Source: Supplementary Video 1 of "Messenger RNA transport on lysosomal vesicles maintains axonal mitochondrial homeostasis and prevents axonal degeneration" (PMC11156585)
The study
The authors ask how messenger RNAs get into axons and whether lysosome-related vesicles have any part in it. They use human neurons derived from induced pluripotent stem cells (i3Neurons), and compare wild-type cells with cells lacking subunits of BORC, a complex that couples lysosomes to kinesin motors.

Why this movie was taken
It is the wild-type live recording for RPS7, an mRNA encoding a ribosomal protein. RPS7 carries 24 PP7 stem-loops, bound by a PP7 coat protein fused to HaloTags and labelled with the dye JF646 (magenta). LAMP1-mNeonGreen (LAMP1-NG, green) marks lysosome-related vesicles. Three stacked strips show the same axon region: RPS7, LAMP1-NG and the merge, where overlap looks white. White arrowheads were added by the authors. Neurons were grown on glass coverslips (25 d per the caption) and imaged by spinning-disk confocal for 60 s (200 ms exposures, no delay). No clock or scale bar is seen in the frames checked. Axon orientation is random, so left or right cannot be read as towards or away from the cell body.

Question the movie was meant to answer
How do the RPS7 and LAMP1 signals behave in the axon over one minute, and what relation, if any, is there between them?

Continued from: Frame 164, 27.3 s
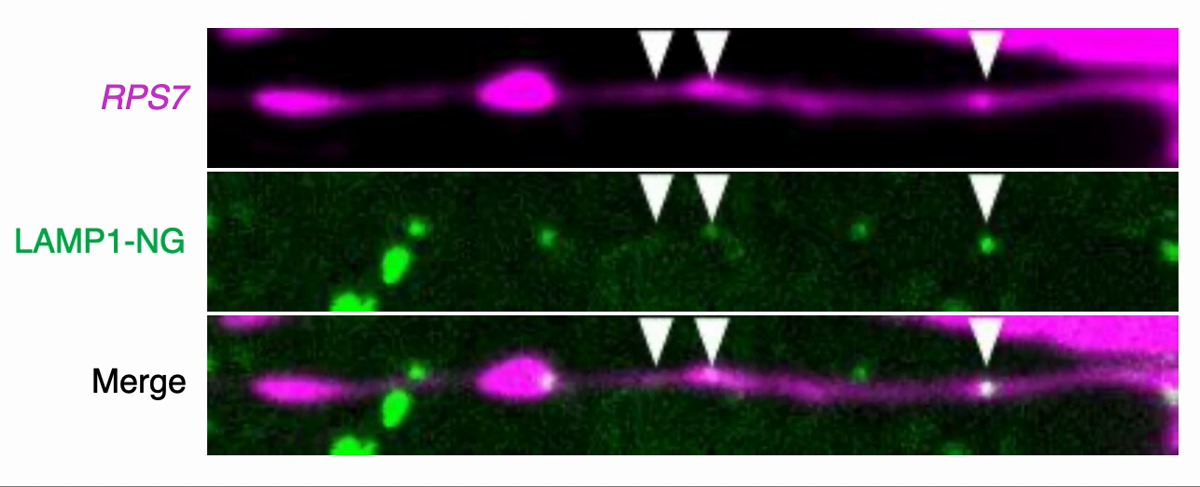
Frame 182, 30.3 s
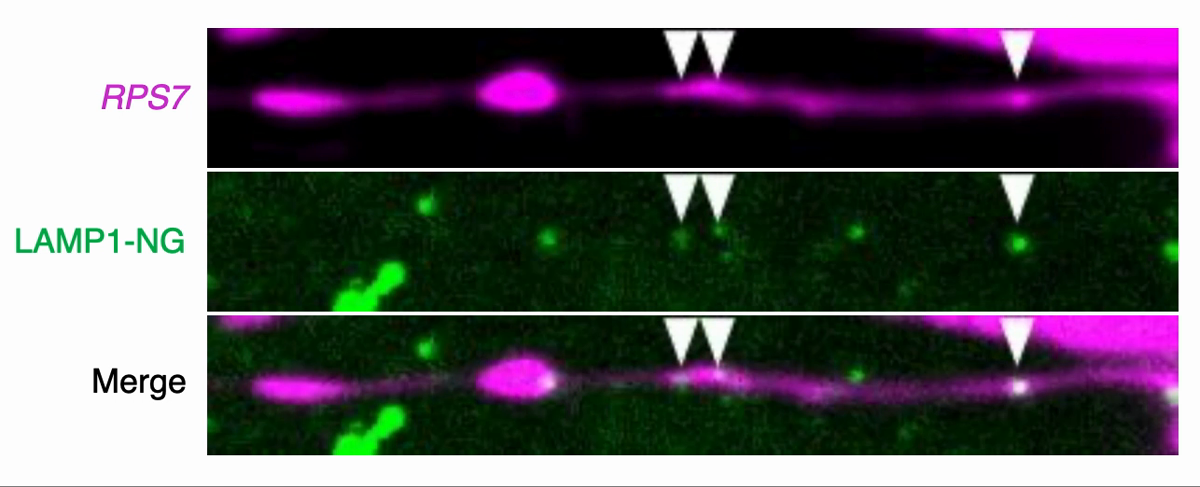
The axon is now bringing a third LAMP1 vesicle up behind the first, which suggests repeated use of this route in one direction. The diffuse haze condenses into a weak spot by 28.3 s and, advancing in small steps, reaches the near tip of the elongated swelling by 30.3 s. A compact RPS7 peak keeps pace with it along shaft where no swelling supplies RPS7, and the swelling's near tip brightens as it arrives, so the third vesicle very probably brings mRNA with it.

The first vesicle edges forward by 28.3 s and then hardly moves, so the third closes on it. Its compact RPS7 peak lies slightly behind its LAMP1, as the third's does, which could be a trailing granule or a small fixed misalignment of the channels. Both may be slowing in the swelling, as the second did.

The second pair takes two small steps, then a longer one by 30.3 s, with RPS7 still centred on LAMP1. This change of pace shared by both signals again favours attachment.

The two pieces of the elongated carrier move apart, the larger joining or touching a LAMP1 cluster off the shaft, so they are now physically separate.

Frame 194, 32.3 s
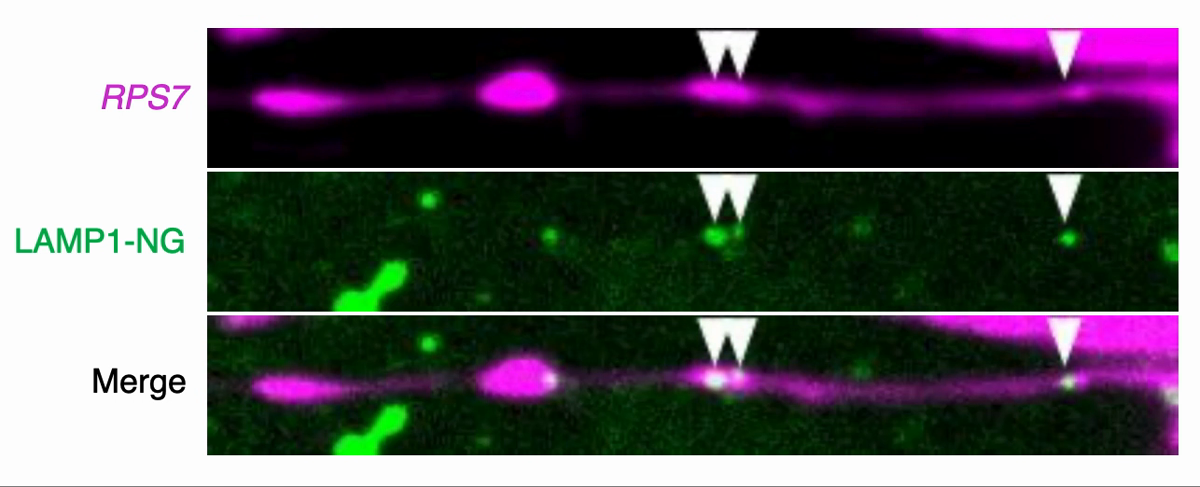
The axon brings the third LAMP1 vesicle into the elongated swelling, close behind the first, and RPS7 there shifts with them. The third advances by 31.7 s and again by 32.3 s, sharpening and brightening as it probably comes into focus. The first moves less, so the gap narrows, but two LAMP1 peaks remain, giving no evidence of fusion. RPS7 withdraws from the swelling's near tip and becomes a compact mass around both vesicles. This strengthens the case that the third carries RPS7, but its share cannot be separated from the first's or from displaced cytoplasm. The mobile signal also suggests that this swelling is partly a cluster of moving cargo, not a fixed varicosity.

The second pair takes a modest step by 31.7 s and a longer one by 32.3 s along the rising shaft. RPS7 is now weaker and slightly ahead of LAMP1. Sequential channel recording of a fast-moving pair could create that offset; loosened attachment is possible but unproven. The fainter vesicle dims without advancing.

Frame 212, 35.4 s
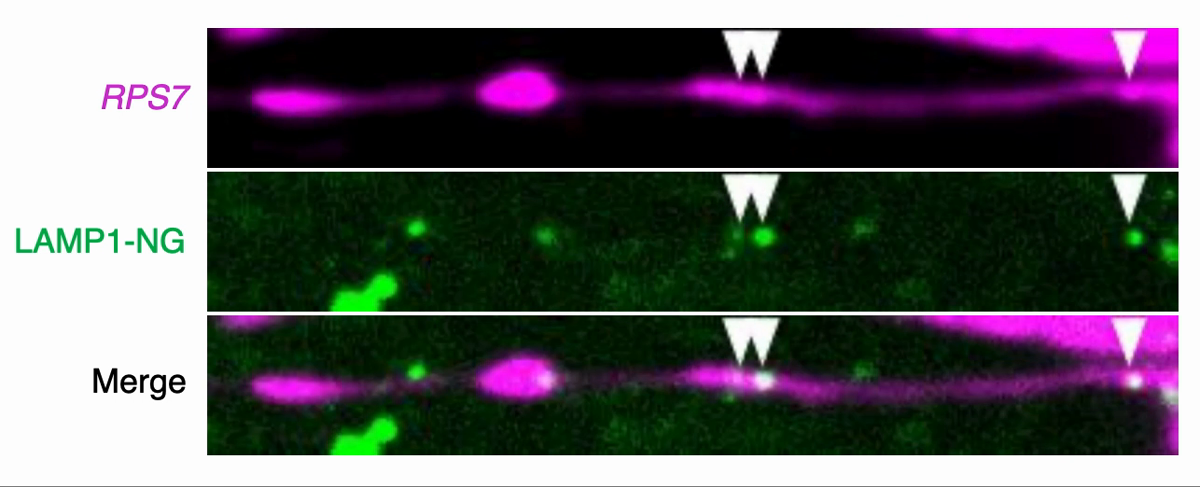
The axon probably lets the third LAMP1 vesicle overtake the first inside the elongated swelling. The brighter third vesicle catches the weaker first by 33.4 s, their signals merge, then stretch by 34.4 s with the bright part leading. By 35.4 s the bright vesicle is clearly ahead, with a weak spot left near the first's old position. This separation argues against stable fusion and suggests independently driven vesicles, although a swap in their brightness is possible.

RPS7 extends forward under the leading vesicle, consistent with cargo, but much stays behind. The swelling therefore also holds a retained pool, tempering my moving-cluster reading.

The second pair makes a long advance by 33.4 s, then shorter ones, with RPS7 centred on LAMP1 again. That makes the earlier offset more likely a recording effect than loosening. Its approach to the bright RPS7-filled structure ahead will soon obscure the overlap.

The small piece of the elongated carrier returns to the shaft's margin, still without an RPS7 peak.

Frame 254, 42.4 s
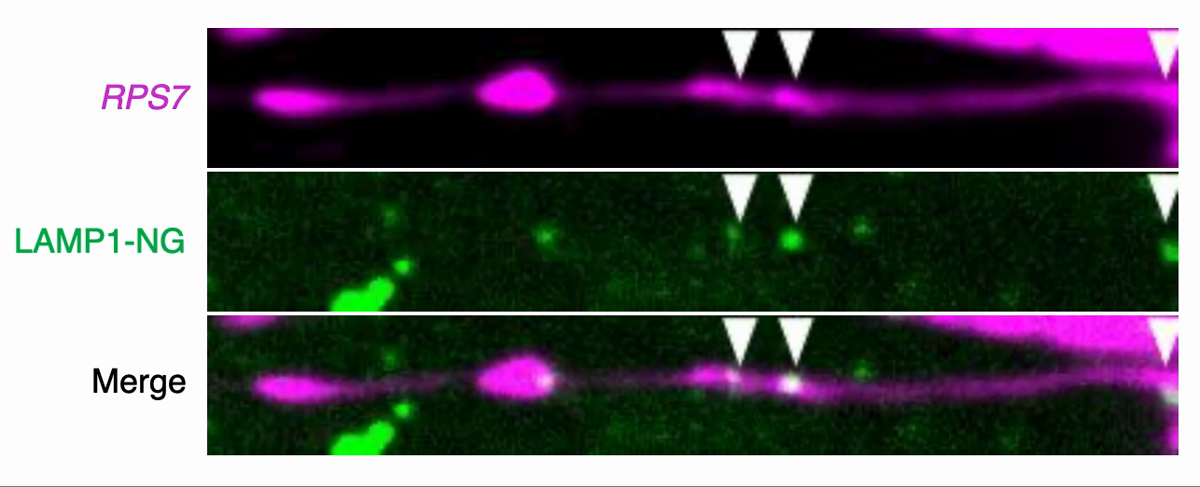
The axon now moves the third LAMP1 vesicle out of the elongated swelling with its own RPS7 peak, the departure needed to show that RPS7 there can be cargo. From 35.4 to about 40 s the vesicle barely moves and RPS7 stays continuous with the swelling. Around 41 s it restarts, and by 42.4 s a compact RPS7 peak sits over it, with a dimmer stretch of shaft behind. The swelling's RPS7 signal, about a third higher while both vesicles waited there than before they arrived, falls as the third leaves. A shared pause and restart favours attachment, although displaced reporter-filled cytoplasm could contribute. The first vesicle stays behind beside the retained RPS7, so the two did not fuse, and any RPS7 with it cannot be told from that pool.

The second pair also pauses, then advances to the bright RPS7-filled structure by 42.4 s, leaving no peak at its resting place. A LAMP1 vesicle already there and the strong RPS7 signal now obscure the pair. Its near-simultaneous restart with the third is probably coincidence, since the first does not follow.

The small piece of the elongated carrier crosses to the other side of the shaft at about 36 s, without an RPS7 peak, as expected in a crossing neurite.

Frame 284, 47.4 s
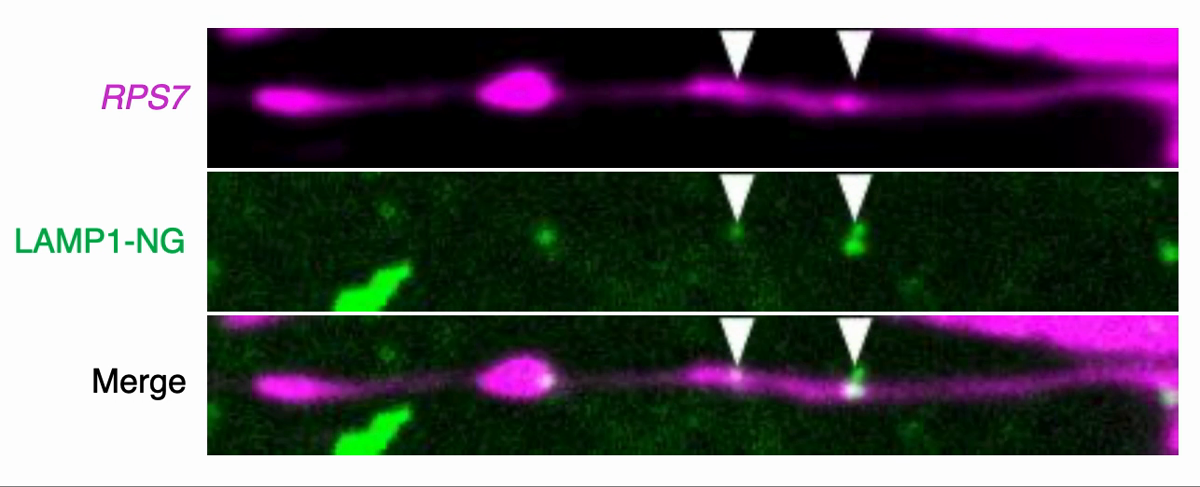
The axon keeps moving the third LAMP1 vesicle with its RPS7 peak, now clear of the elongated swelling, which strengthens the case for co-transport. The vesicle slows near 44 s, then takes lengthening steps to 47.4 s. A compact RPS7 peak follows each step, slightly behind LAMP1, as a trailing granule or a small fixed misalignment of the channels could produce. Some RPS7 remains spread through the shaft behind it, so displaced cytoplasm may still contribute.

By 47.4 s the vesicle has drawn level with and touches the fainter LAMP1 vesicle at the shaft's margin, the one the second pair passed earlier. RPS7 stays on the shaft vesicle alone, so contact has not visibly transferred mRNA; fusion cannot yet be judged. The first vesicle barely moves beside the retained RPS7 pool, again showing independent control.

The second pair can no longer be followed in the bright structure. The small off-shaft piece disappears by 44.9 s, perhaps rejoining the larger carrier, which later stretches toward its former position, or leaving focus.

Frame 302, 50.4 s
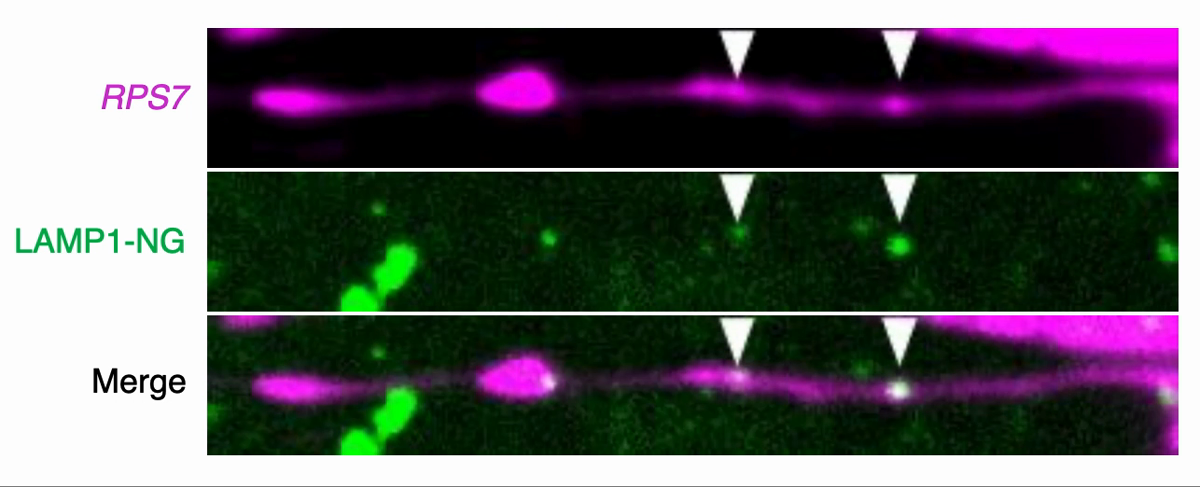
The axon carries the third LAMP1 vesicle and its RPS7 spot past the fainter vesicle and onto the thin shaft, the same stretch that gave the second pair its clearest evidence. The vesicle takes only a small step by 48.4 s while still touching the fainter one, then two longer steps by 49.4 and 50.4 s. The RPS7 peak keeps this pace and leaves no peak at the contact site, so a shared ride is more likely, although a moving bulge of cytoplasm is not excluded. The brief slowing could reflect contact or ordinary motor pausing.

A clear gap opens by 49.4 s, which answers the open question: the two vesicles touched without fusing. The fainter one stays behind, dimmer and without an RPS7 peak. The first vesicle edges forward slightly, and by 49.4 s a second RPS7 peak stands out beside it, distinct from the retained pool, the first hint that RPS7 is leaving the pool with it.

The elongated carrier reaches right across the shaft by 49.4 s, then draws back and narrows into two lobes by 50.4 s, again without an RPS7 peak.

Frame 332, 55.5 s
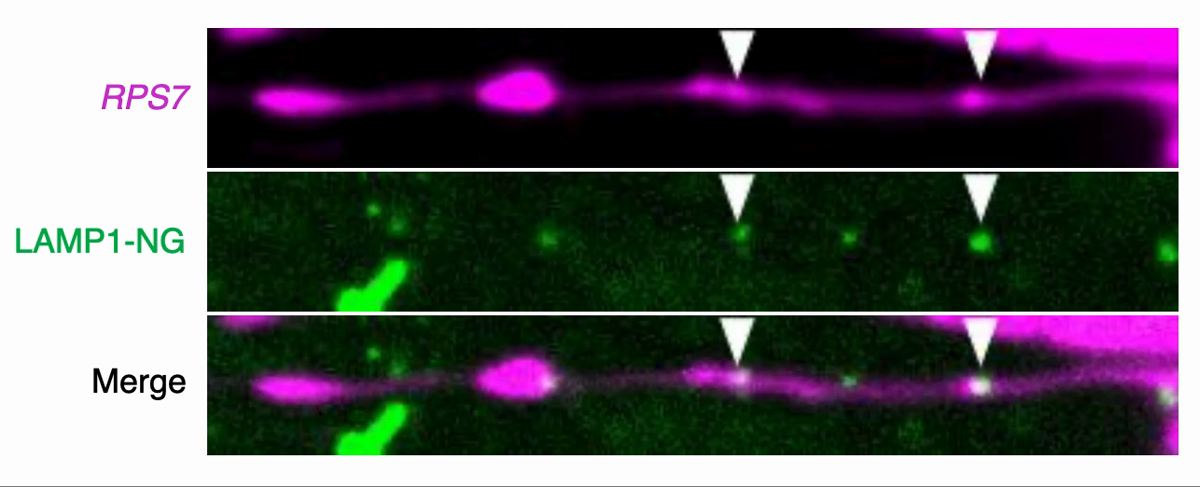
The axon keeps carrying the third LAMP1 vesicle and its RPS7 spot along the thin shaft, repeating the second pair's route and strengthening the case for co-transport. The pair advances at 51.3, 52.3 and 53.2 s, makes its longest step by 54.3 s and then holds. The shaft behind keeps no RPS7 peak. RPS7 lies slightly behind LAMP1 while the pair is slow or still, but centred or ahead as it speeds up. This is what recording RPS7 a fraction of a second after LAMP1 would produce, so the shift needs no movement of the granule around the vesicle. The lag that persists at rest is either a trailing granule or fixed misalignment.

The fainter vesicle sharpens and steps the opposite way by 55.5 s, ending over the shaft without an RPS7 peak. It is therefore mobile and may belong to this axon, though an overlying neurite remains possible. The first vesicle stays near the retained RPS7 pool, with a separate RPS7 peak close behind it.

A small LAMP1 spot appears beyond the elongated carrier's tip at 54.3 s and lies on the shaft's far margin by 55.5 s, crossing the axon without an RPS7 peak. It may have budded or entered focus.

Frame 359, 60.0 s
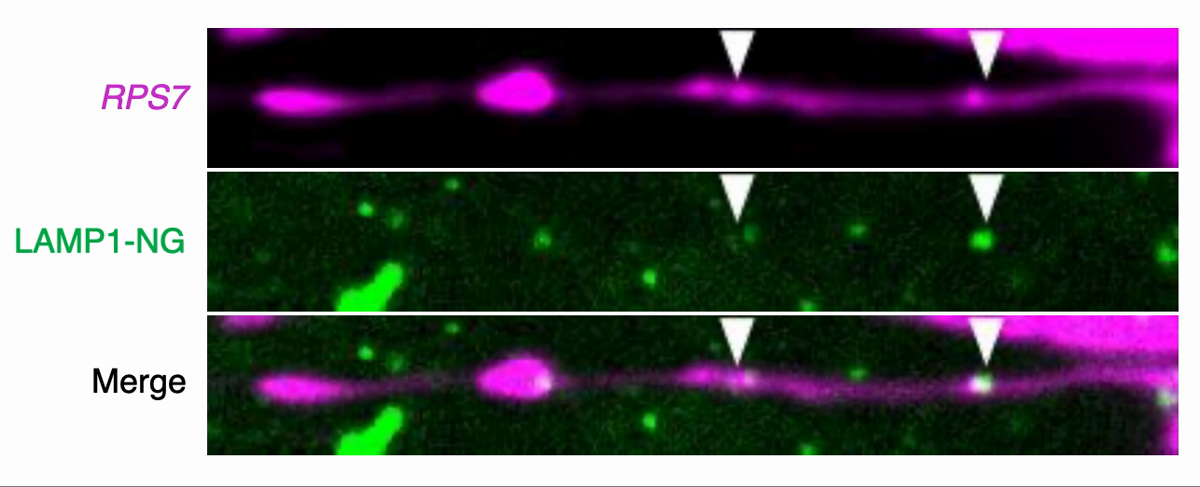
The axon holds the third LAMP1 vesicle and its RPS7 spot nearly still on the thin shaft, a shared pause after their long run. RPS7 stays as a compact peak slightly behind LAMP1, so it neither disperses nor travels on alone, as expected if the granule is bound to the vesicle. The first vesicle edges forward and dims. The RPS7 peak close behind it creeps forward too, and the gap between that peak and the retained pool deepens, so the first vesicle is probably drawing RPS7 out of the pool.

The fainter vesicle shifts back off the shaft to its margin by 58.5 s, still without an RPS7 peak, which weakens my suggestion that it belongs to this axon. Newly visible off-shaft LAMP1 vesicles also lack RPS7.

Over the minute, three LAMP1 vesicles moved with RPS7 in one direction, the first with gaps in view, while much RPS7 stayed put. The LAMP1 structures without RPS7 mostly lie beside or across the axon. This supports co-transport, but cannot establish direct tethering, axonal polarity or a need for BORC; the last requires the BORC-deficient neurons.

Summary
Neurons send mRNA along axons on motor-driven carriers, and here lysosome-related vesicles appear to be such carriers for a small share of RPS7. The first LAMP1 vesicle left its swelling at about 4 s with a faint RPS7 punctum, crossed the larger swelling by 14 s and left it with a weak RPS7 peak (16–18 s). It was then dim until about 26 s, waited in the elongated swelling, and was edging out of the retained pool with an RPS7 peak by 60 s. The second appeared beyond the larger swelling with RPS7 by 5–6 s, passed through the elongated swelling (10–18 s), carried its spot along the thin shaft (20–35 s), paused, and reached the bright RPS7-filled structure by 42 s. The third, dim at first, brought RPS7 along the shaft (25–30 s), probably overtook the first inside the elongated swelling (33–35 s), left with RPS7 by 42 s, touched and passed a marginal vesicle (47–50 s), and paused with its RPS7 to 60 s. All three travelled in one direction, stop-and-go, as expected of motors on microtubules. Most RPS7 stayed in the swellings and shaft.

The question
The movie answers this largely. RPS7 and LAMP1 signals move, slow and stop together on shaft where no swelling supplies the overlap: the first at 4–10 s, the second at 20.3–35.4 s, the third at 25–30 s and 42.4–60.0 s. Chance overlap is therefore unlikely. Leakage between channels is too, because the far brighter elongated carrier crosses the axon without an RPS7 peak. The first vesicle's cargo is least certain at 20–25 s, when its LAMP1 nearly vanishes. Overlap within swellings (13.2, 27.3 s) is weak evidence alone. All three vesicles seen travelling along this axon carried RPS7; those without it mostly lie beside or across the shaft, so selectivity among axonal vesicles cannot be judged. RNA granules were earlier seen to travel with lysosomes in rat axons (PMC6890474). Direct binding, axonal polarity and BORC dependence cannot be judged here; ARL8, which BORC recruits, can also couple lysosomes to dynein (PMC8938451), so the vesicle type does not reveal direction.

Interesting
First, the elongated swelling keeps its RPS7 while vesicles add to it and leave: its signal rose by about a third while the first and third waited there (35–40 s) and fell as the third left. The vesicles thus probably bring their own RPS7. The standing pool may be stored mRNA or merely unbound coat protein. Single-molecule FISH, a coat-protein-only control and photobleaching of a swelling would separate these.

Second, vesicles move independently: one overtakes another, and two touch without lasting fusion or visible mRNA transfer (33–35 s, 47–50 s). Different motor activity or separate tracks could explain this. I am fairly confident of the passing at 47–50 s, less so of the overtaking. The third carrier's origin is also unclear: RPS7 became two peaks at 19–20 s, so a carrier may have divided or another joined. Photoconverting single vesicles and imaging microtubules in super-resolution would test these.

Third, RPS7 lies about half a vesicle's apparent width behind LAMP1 at rest and moves to level or ahead as the pair speeds up. The change follows speed, as expected if RPS7 was recorded slightly later, so it is not evidence of a loose tether. The lag at rest could be a trailing granule or channel misalignment. Simultaneous two-camera imaging with alignment beads, plus an inert cytoplasmic dye to exclude moving bulges, would decide.

